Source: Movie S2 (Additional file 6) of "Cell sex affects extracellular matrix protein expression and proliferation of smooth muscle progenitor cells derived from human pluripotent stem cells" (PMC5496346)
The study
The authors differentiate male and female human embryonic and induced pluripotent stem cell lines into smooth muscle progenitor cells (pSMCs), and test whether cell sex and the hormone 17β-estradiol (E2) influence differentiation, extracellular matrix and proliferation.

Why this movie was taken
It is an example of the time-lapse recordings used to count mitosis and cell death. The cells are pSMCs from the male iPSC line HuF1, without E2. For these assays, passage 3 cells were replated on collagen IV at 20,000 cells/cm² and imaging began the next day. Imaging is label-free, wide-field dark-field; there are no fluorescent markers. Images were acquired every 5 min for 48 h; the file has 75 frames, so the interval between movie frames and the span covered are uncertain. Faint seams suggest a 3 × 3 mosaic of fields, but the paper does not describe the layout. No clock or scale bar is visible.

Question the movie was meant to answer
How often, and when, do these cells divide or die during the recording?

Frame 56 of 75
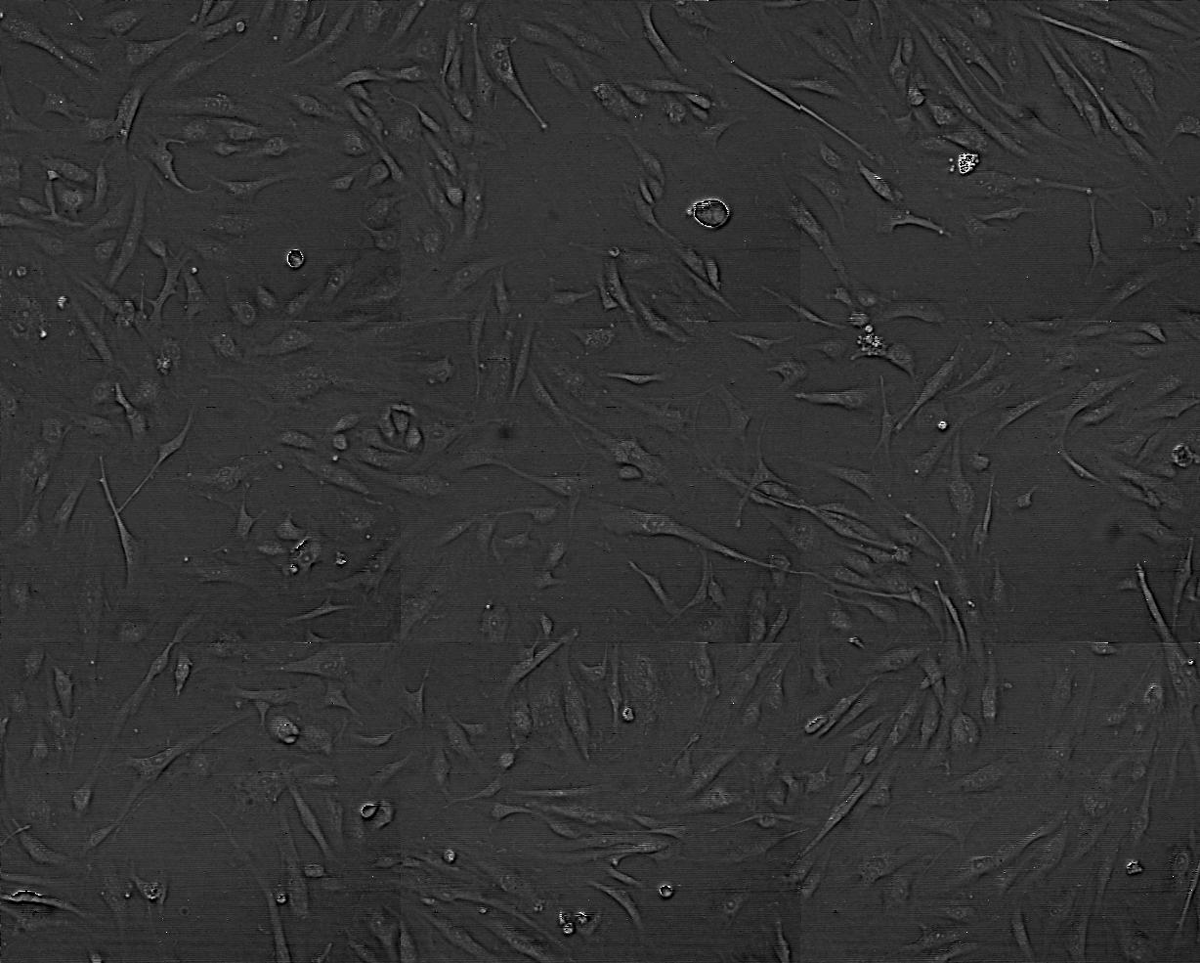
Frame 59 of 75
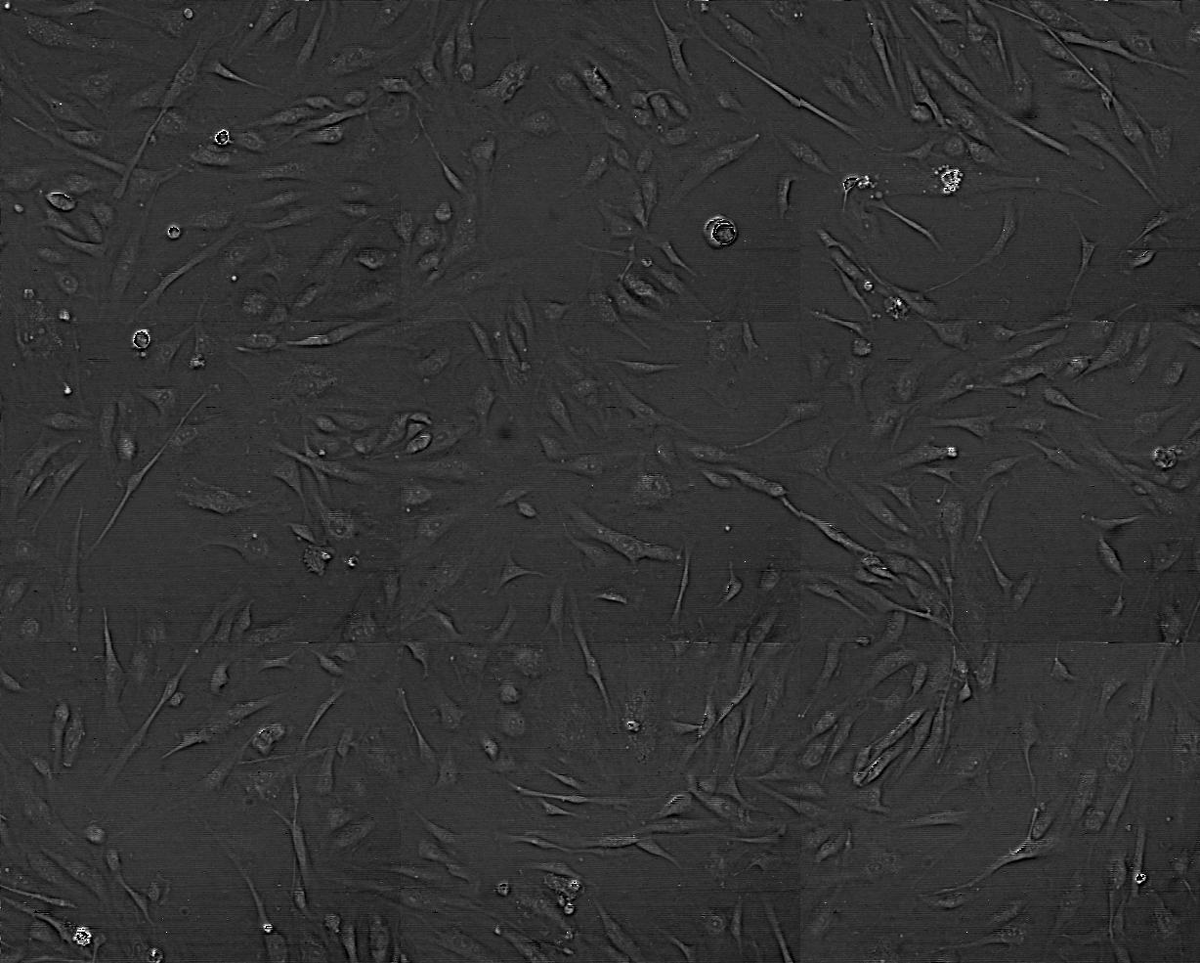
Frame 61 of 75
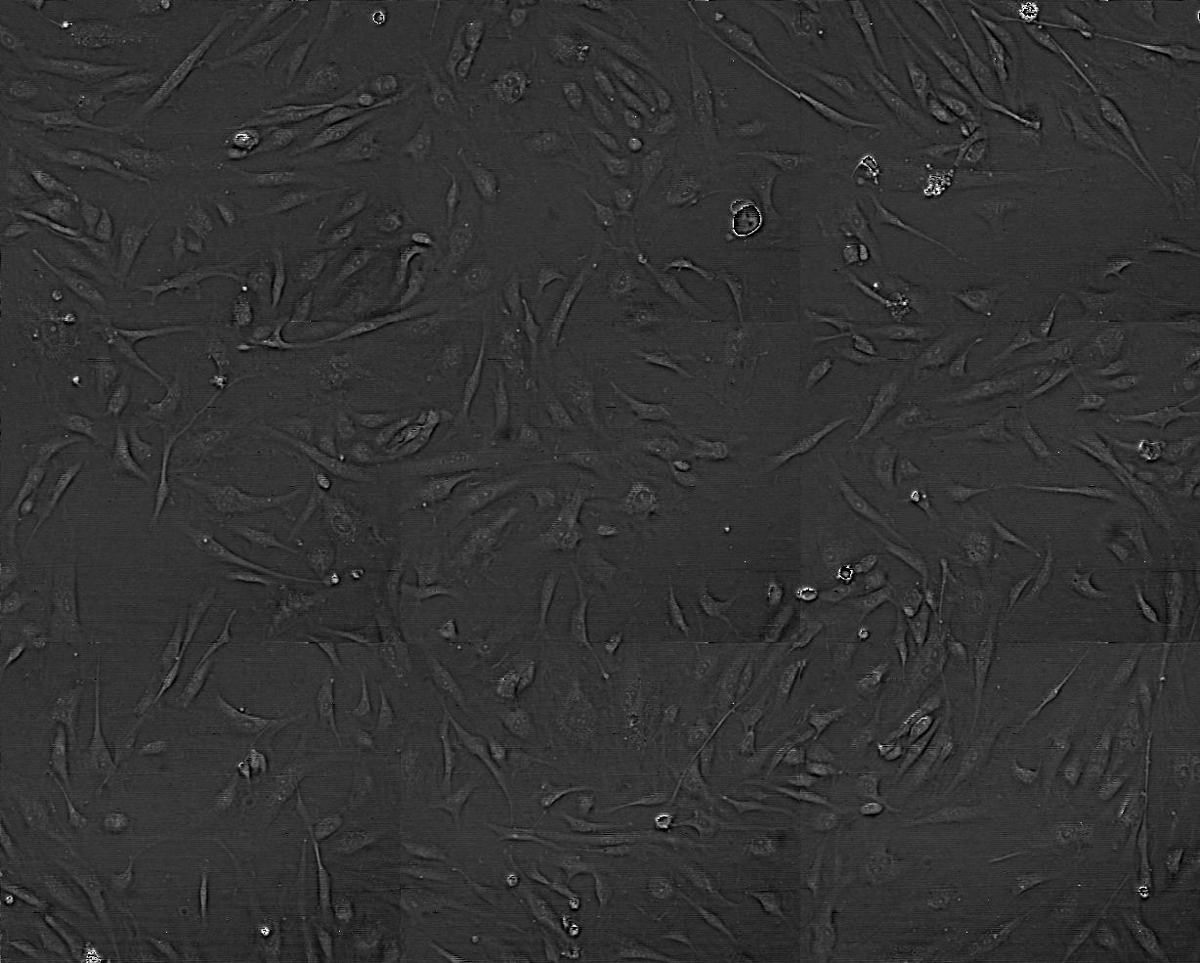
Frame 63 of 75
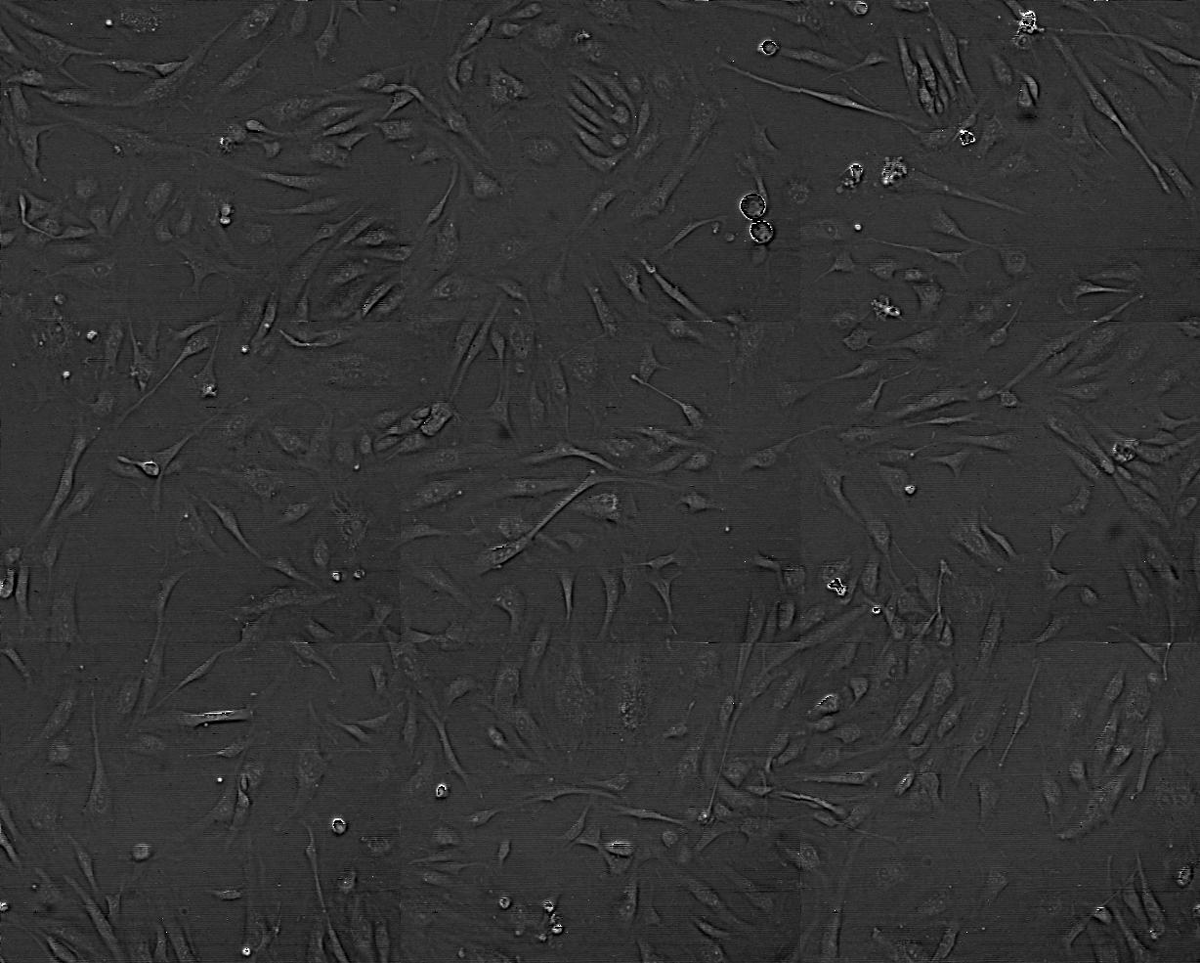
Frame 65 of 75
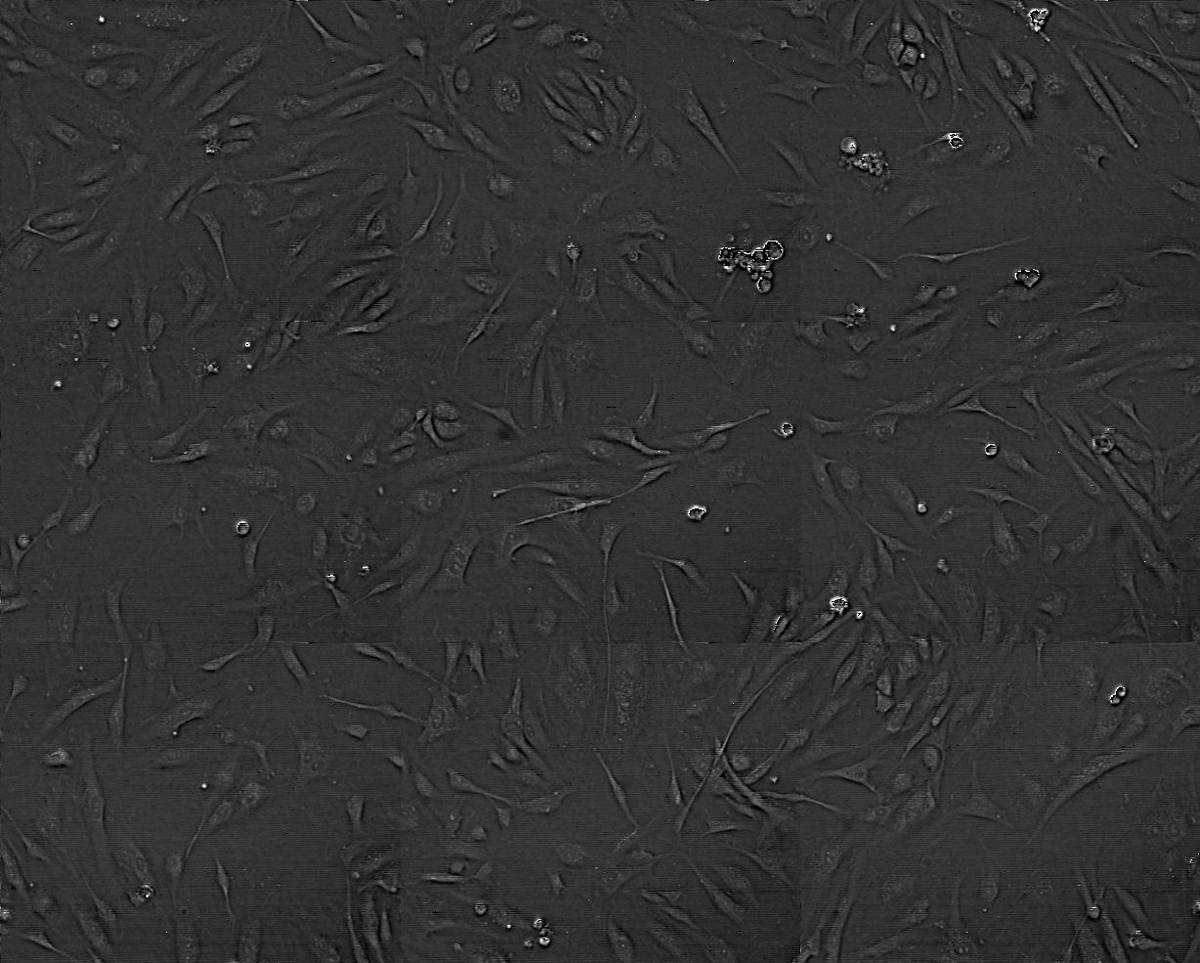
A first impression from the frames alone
Remains of two separate deaths move together and merge into one clump on a spread cell. Seen: the beaded fragments and the knobbly body first lie several body widths apart. The gap narrows in nearly every frame from 58 to 65, and the two end as one granular clump, later lying over or along a spread cell. Random jostling should make the gap wander, so a near-monotonic approach suggests directed force. Established: adherent cells carry attached particles rearward by actin flow, and non-professional phagocytes can engulf apoptotic cells. Inference: one living cell, or two contracting neighbours, gathers both corpses. My notes recorded a gathering clump but not this convergence.

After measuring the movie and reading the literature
A crawling cell carries a corpse into another
In one filmed event, the remains of two dead cells came together mainly because a living smooth muscle progenitor cell appeared to crawl under one of them and carry it to the other, which hardly moved towards it.

The cause and mechanism cannot be tested here: nothing is labelled, and the 5-min originals are not available. What can be seen is one pair of corpses that come together, because one appears to be carried to the other.

The right-hand corpse is a rounded, knobbly body by frame 50. The left-hand one is a spindle that breaks into beads between frames 56 and 57. Their gap widens from 86.6 to 94.5 px between frames 57 and 58, then closes in 8 of 8 steps to 18.8 px at frame 66. The first reader saw a real approach, but it is one-sided: over frames 58-65 the right corpse supplies 91.8 px and the left one moves 20.1 px the wrong way. Nor do they fuse; two bodies can still be told apart in frames 72-74.

A large, faint, flat cell creeps leftward and reaches the right corpse at about frames 55-57. Before that the corpse had drifted 28 px right; afterwards it moves 95 px left. A bright bead on the cell's tail travels from x 1049 to 861 over frames 55-66. In frames 62-64 the corpse rides over the front of this tailed cell. Some measurements are weaker: the nucleus is hidden under the load, automatic tracking of it failed, and bead and corpse steps correlate only at r=0.46 with 9 steps.

That a cell actively gathers both corpses is less well supported. The left body does not respond to the carrier. Across tracked pairs, five closing steps are no commoner than five opening ones (2 against 4 of 45 windows; looser, 8 against 21 of 287). A loaded cell may simply have met a second corpse.

Carriage recurs in the female-line movie, where three cells followed frame by frame carry bright bodies (4 of 11 tracks). In one, bodies that are apart at frame 58 form a group by 60 and stay with a large spread cell to 75. That makes gathering two events in two movies, too few to call it a habit, and those bodies are less surely corpses.

The source paper only counts deaths and divisions in the passages and figure examined; Figure S5 could not be opened. Smooth muscle cells that engulf dead cells and carry off a fragment have been filmed before (PMC5088226), and astrocytes gather corpses (PMC3312890). What is left as new is the human progenitor setting and delivery to a second corpse. A membrane label and pHrodo at 5-min intervals would show whether the cargo is engulfed.

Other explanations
(a) One cell pulls both corpses together (actin flow or reeling in). For: faint cell edges in frames 57-61 extend towards the left body, and in HuF5 one spread cell holds a group of bodies. Against: the left body nets -20.1 px of approach, and its steps do not follow the bead (r=-0.13, 9 steps). 0.10 as the main cause.
(b) Two contracting neighbours tow both bodies inward. Against: only one body moves inward and one carrier is seen. 0.04.
(c) Chance jostling or flow moves the clump. Against: reversal on contact and sustained motion with the cell. 0.05. But that the loaded cell met a second corpse may be chance: for body pairs 50-200 px apart, five closing steps in a row occurred in 2 of 45 windows and five opening in 4 of 45; net change beyond 40 px was closing in 2, opening in 6 (15 pairs). Looser thresholds: 8 closing and 21 opening of 287; 20 and 42 of 500. HuF5: none at the strict threshold; 0 and 5 of 49; 1 and 8 of 101. So closing is not in excess. Windows overlap and tracks include rounded live cells.
(d) Stage or stitching shift. 0.01 (neighbours differ).

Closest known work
Nearest: PMC5088226 (opened by keyword), Sandison 2016. Time-lapse of migratory smooth muscle cells that engulf dead cells and debris; a cell fragment "was picked up and carried off by another cell", and one cell first reels in debris. Same: motile smooth muscle cells, live imaging, carriage of remains. Left as new: human iPSC-derived progenitors, and carriage of one corpse up to a second; not in the passages read.
PMC3312890 (opened by keyword): astrocytes adhere to and gather several corpses towards the cell body. Same: one cell collects several. Differs: the astrocytes did not migrate.
PMC5712531 (search abstract only): fibroblasts, endothelium and epithelium can engulf apoptotic cells.
PMC12428674 (opened by keyword): failed clearance of dead retinal pericytes and SMCs; less close.

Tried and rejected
My first version said convergence repeated in 0 of 1 other movie. Looking at all 11 HuF5 tracks found one gathering event, so I withdrew that. Automatic nucleolus tracking jumped after about frame 52; nuclear positions are by eye. The pair null is small, with a 26-28 px linking limit, and is used only to show no excess of closing. A granular body in HuF1, frames 64-75, moves steadily but no single carrier was clear. Searches for particle gathering by migrating cells and for SMC uptake of apoptotic SMCs gave nothing closer.

